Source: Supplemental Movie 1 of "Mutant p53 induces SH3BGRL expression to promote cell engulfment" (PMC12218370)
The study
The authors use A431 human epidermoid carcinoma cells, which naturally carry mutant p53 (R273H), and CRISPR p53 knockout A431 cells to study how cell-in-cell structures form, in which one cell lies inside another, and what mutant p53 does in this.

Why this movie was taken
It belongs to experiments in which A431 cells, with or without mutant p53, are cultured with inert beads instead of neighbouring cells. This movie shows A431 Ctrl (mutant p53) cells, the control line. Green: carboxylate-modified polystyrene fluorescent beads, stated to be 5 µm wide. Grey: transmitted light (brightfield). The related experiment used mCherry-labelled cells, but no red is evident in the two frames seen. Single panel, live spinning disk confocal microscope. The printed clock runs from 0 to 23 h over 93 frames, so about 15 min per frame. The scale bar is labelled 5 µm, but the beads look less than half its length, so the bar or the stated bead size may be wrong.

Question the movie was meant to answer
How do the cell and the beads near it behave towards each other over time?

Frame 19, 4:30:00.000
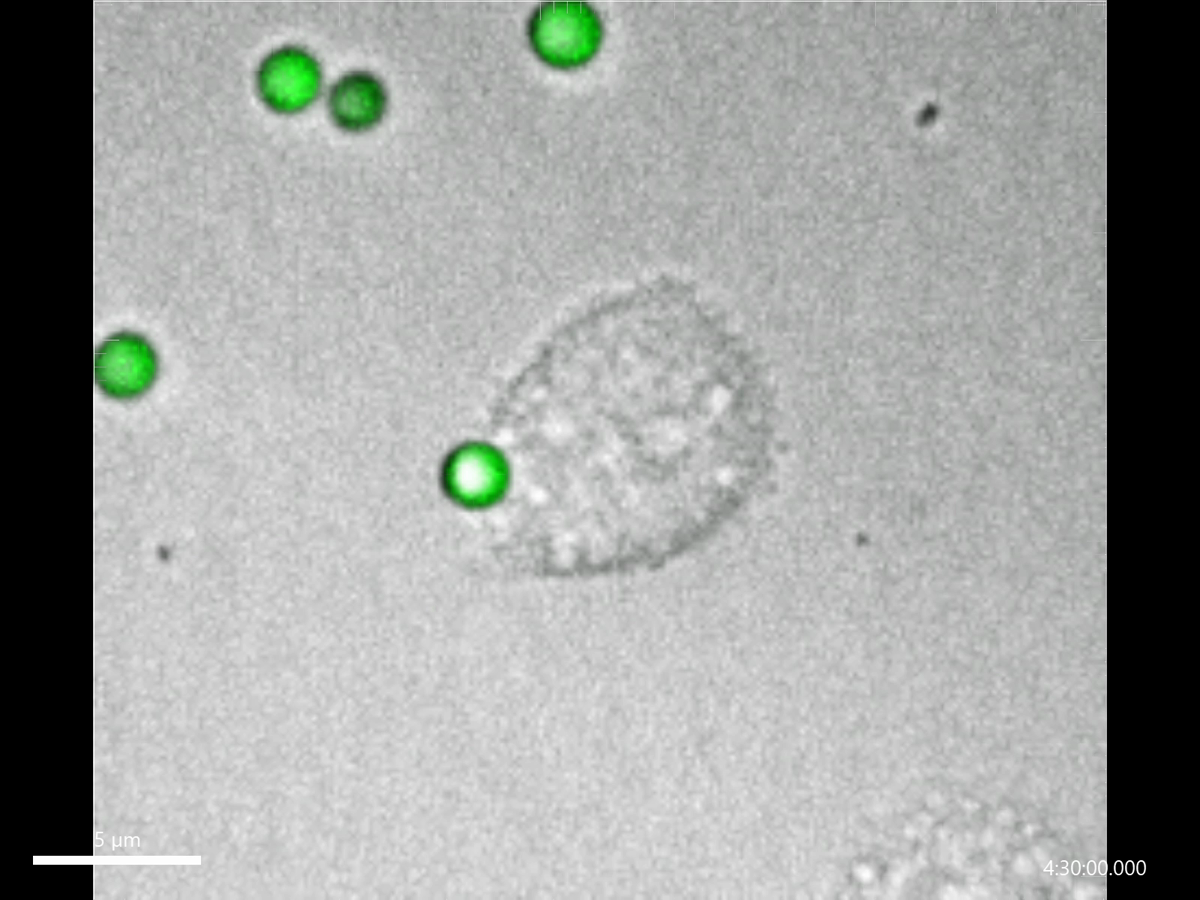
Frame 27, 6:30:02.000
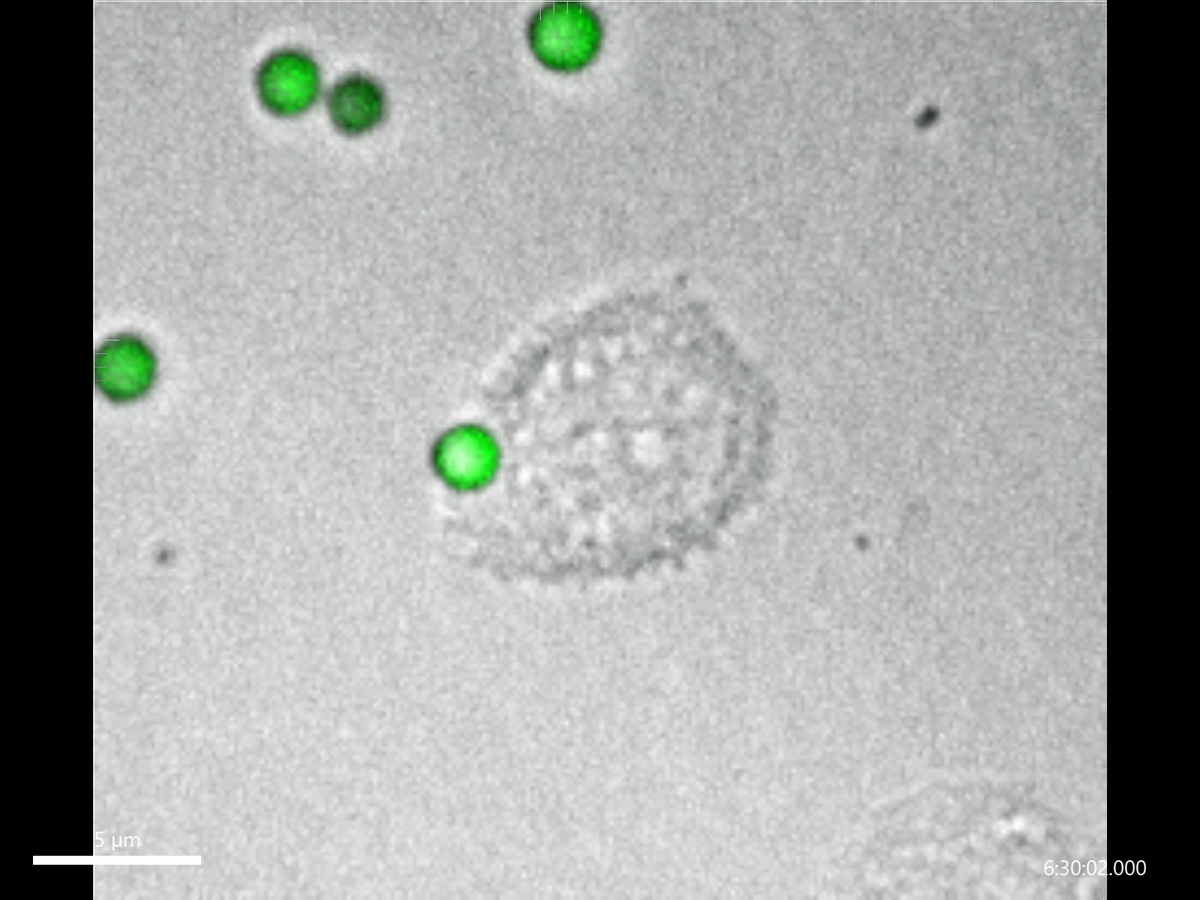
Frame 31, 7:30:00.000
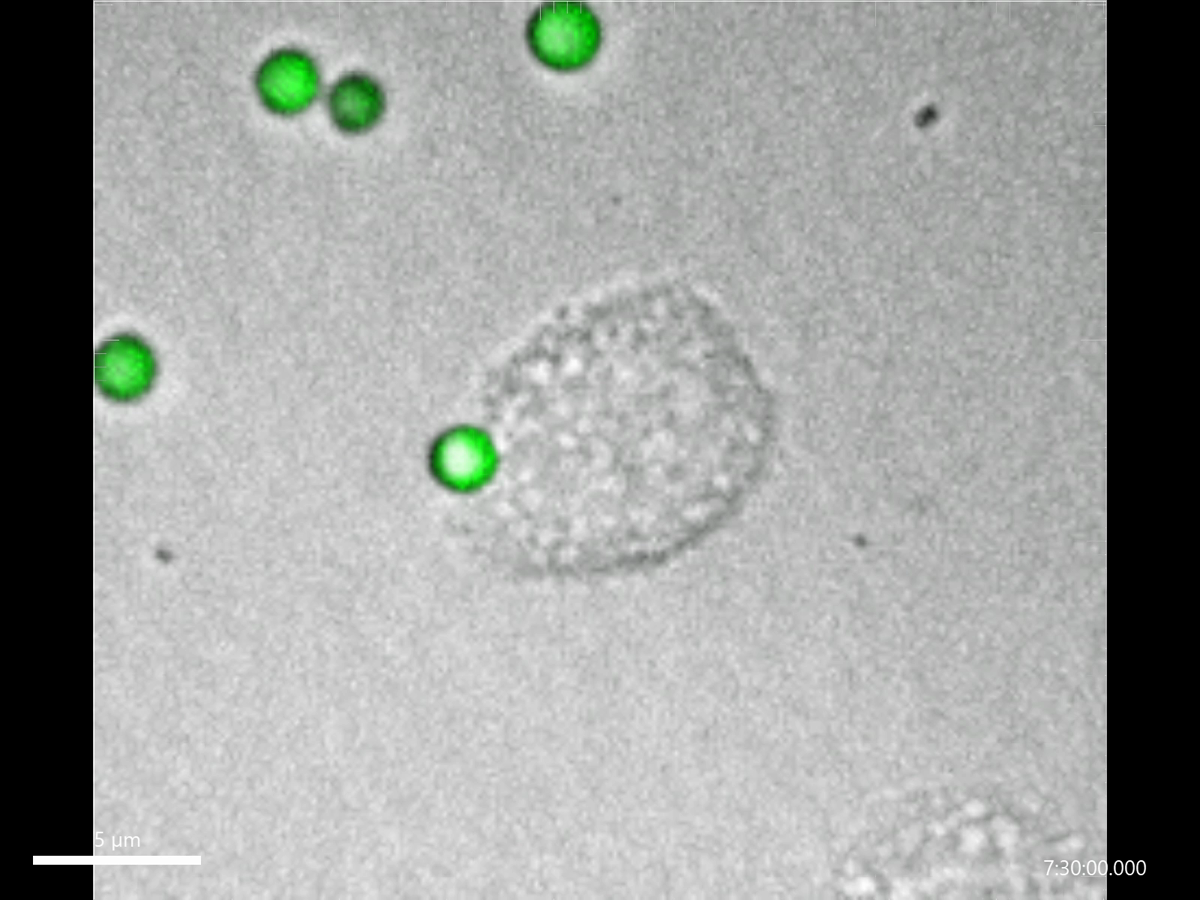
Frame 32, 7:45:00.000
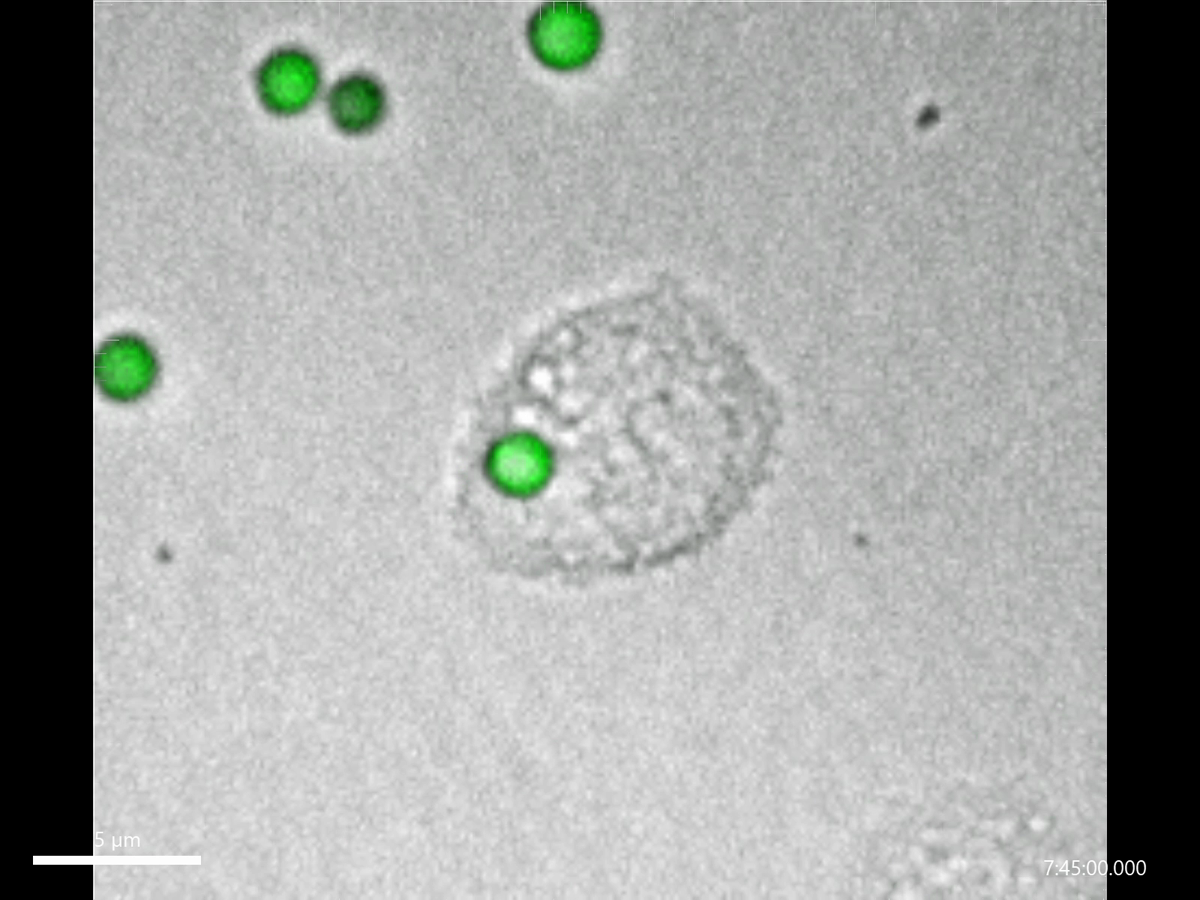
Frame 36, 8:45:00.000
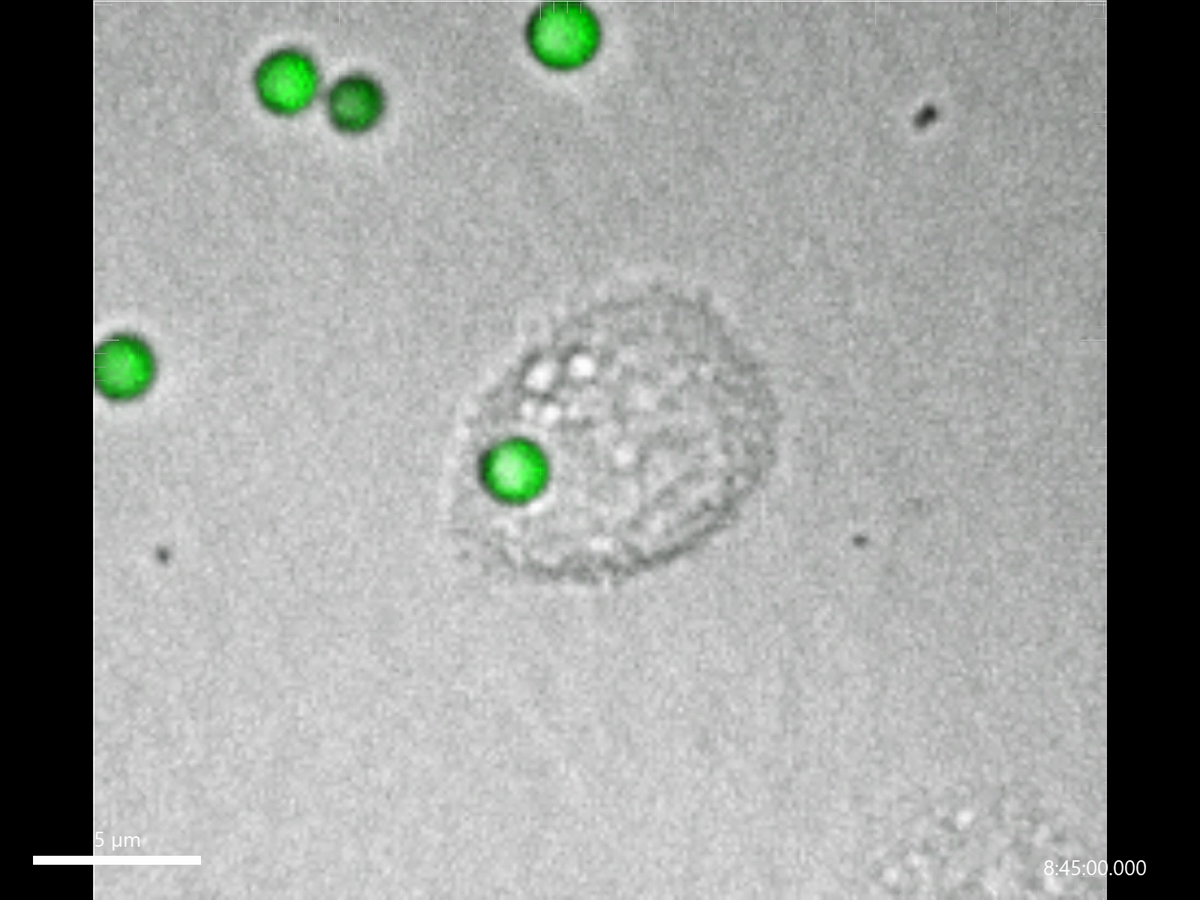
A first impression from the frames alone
After more than seven hours of stalled contact, the bead moves inside the cell outline within one 15-minute interval and stays there. Seen: from 0:00 to 7:30 the attached bead lies mostly outside the outline. Between 7:30 and 7:45 it moves about 0.8 of its diameter inward, cell margin now runs beyond it, and distant beads stay put. It remains within or at the outline to the end, about 15 hours later. Established: an inert bead has no cadherins or contractility, so the force must come from the cell. Inference: the switch-like step suggests a threshold, such as slow receptor engagement, enough spreading for a lobe to pass around the bead, or a contraction pulse. Spreading over or under the bead, or carriage onto the upper surface, is not excluded. If this is uptake, the cell can engulf without any help from the target, which bears on whether host-side activity suffices in cell-in-cell formation.

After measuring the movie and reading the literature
Cell draws in a bead after long delay
In one filmed cancer cell, a plastic bead stuck to its edge for seven and a half hours was then drawn inside the cell's outline within one 15-minute gap between frames and stayed there, although the film cannot prove that it was fully swallowed.

This report rests on one bead on one cell (1 of 1). Whether the bead is truly inside, and why it moved when it did, cannot be tested with this movie: there is no membrane label, no outside-only label, no depth information and no faster imaging.

What is seen: a fluorescent bead is stuck in a shallow notch at the edge of an A431 cell with mutant p53. For seven and a half hours it stays at the edge. It is not still: it slides about one and a half bead widths along the margin and drifts slightly outward. The cell edge below it comes level with its outer side, while the edge above falls back. Between 7:30 and 7:45 the bead moves inward by 55 pixels, 0.80 of its width, the largest of its 92 steps; two distant beads show that the stage did not move. The ring around it becomes cell-like on every side, from 71% to 100%, in each of the next eleven frames. The cell margins above and below hay hardly move; only the notch fills. The bead moved in; the cell did not simply spread past it. Four later frames give shallower readings (51, 55, 66, 88), so 'stays inside' rests on the run of frames, not on each one.

Is it inside? Probably, about 75%. It lies against vacuoles and moves with them. But a bead on the surface would also follow a contracting cell, and the authors' side views in Fig 2G, apparently of this cell, show no membrane above or below it.

Does the short step mean a threshold? Only weakly. Frames are 15 minutes apart, and engulfment is known to take 10 to 25 minutes in the slow mode of macrophages and 23 to 32 minutes for coated beads in epithelial cells. Ordinary engulfment after a long wait could look much the same. Models do predict cups that stall, but one bead cannot separate these.

The source paper already calls this movie bead uptake, says A431 cells are inherently able to engulf, and finds no significant difference between mutant p53 and knockout cells. That the target need not help is its own conclusion. Left over is the time course of this one event. Vacuoles near the bead grow afterwards, but some were visible before entry, so no cause is claimed. This is a clear single case of a known process; many beads, faster imaging and an outside-only label are needed.

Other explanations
1. Bead carried on to the upper surface, or lying under a lamella: about 22%. For: the outline is a projection and Fig 2G does not resolve membrane. Against: abrupt closure of the ring and lasting contact with vacuoles; none of this is decisive.
2. Cell merely spread past a stationary bead: under 3%. Against: the bead moved 55 px relative to fixed beads and the flanks did not.
3. Drift, focus jump or splice: under 2%. Against: fixed beads stay in place. Their centre brightness does wander (about 0.3-0.5), without a jump at frame 32.
The next two concern kinetics, not location.
4. Ordinary 10-15 min uptake after a long wait, with no threshold: about 50%. For: 15 min sampling; slow sinking in macrophages takes 10-25 min, epithelial internalisation 23-32 min. Against: no inward movement, and slight outward drift, in the hours before.
5. Chance contraction pulse: about 20%. For: later contraction moves the bead by 31-48 px. Against: segmented area rises from 93,868 to 99,652 px over the step, partly the filled notch, and the flanks hold still.

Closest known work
PMC12218370 (source, opened): same bead, uptake reported; no time course.
PMC2699028 (nearest outside paper, opened in part): epithelial MDCK and Caco-2 cells take up InlA-coated beads, internalisation 23-32 min, single beads followed at 3-5 min intervals with an abrupt signal drop. Same: bead uptake by non-professional epithelial cells. Differs: ligand-coated, centrifuged on to cells, the drop reports acidification, no multi-hour wait.
PMC7948798 (opened in part): macrophage sinking phagocytosis 10-25 min against 2-3 min cups; professional phagocyte, red cells.
PMC13061334 (opened in part): model in which engulfment can stall; it summarises van Zon et al. (PMC2736656, could not be opened) as a bottleneck at half engulfment.
PMC4190621: could not be opened.
PMC7835802 (opened in part): 3T3 cells envelop 2 µm carboxylated beads, uncoated or coated, at 15 min and 3 h; fixed cells.
PMC6695441 (abstract seen; no match for bead terms): non-professional phagocytosis is general in normal tissue cell lines.
Left as new: only the time course of one bead on one A431 cell (long wait, sliding, one short inward step past still flanks).

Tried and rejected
First segmentation gave no output; redone at half resolution. Bead centre brightness as a marker of entry: rejected, the fall starts near frames 27-28 and reverses at 31 and 34. Whole-cell vacuole measure jumped at frame 32, but its mask changes with the bead; a fixed window shows a gradual rise. The far-side control fluctuates between 0 and 1,747 px with its highest values late, so it is noisy, not strictly flat. Step size as unique: rejected (47.7 px at frames 67-68). A two-sided embrace before entry: rejected, only the lower flank came level with the bead. Ten searches gave no paper with a multi-hour waiting time for uncoated 5 µm beads on carcinoma cells; this is a limited search of open papers.

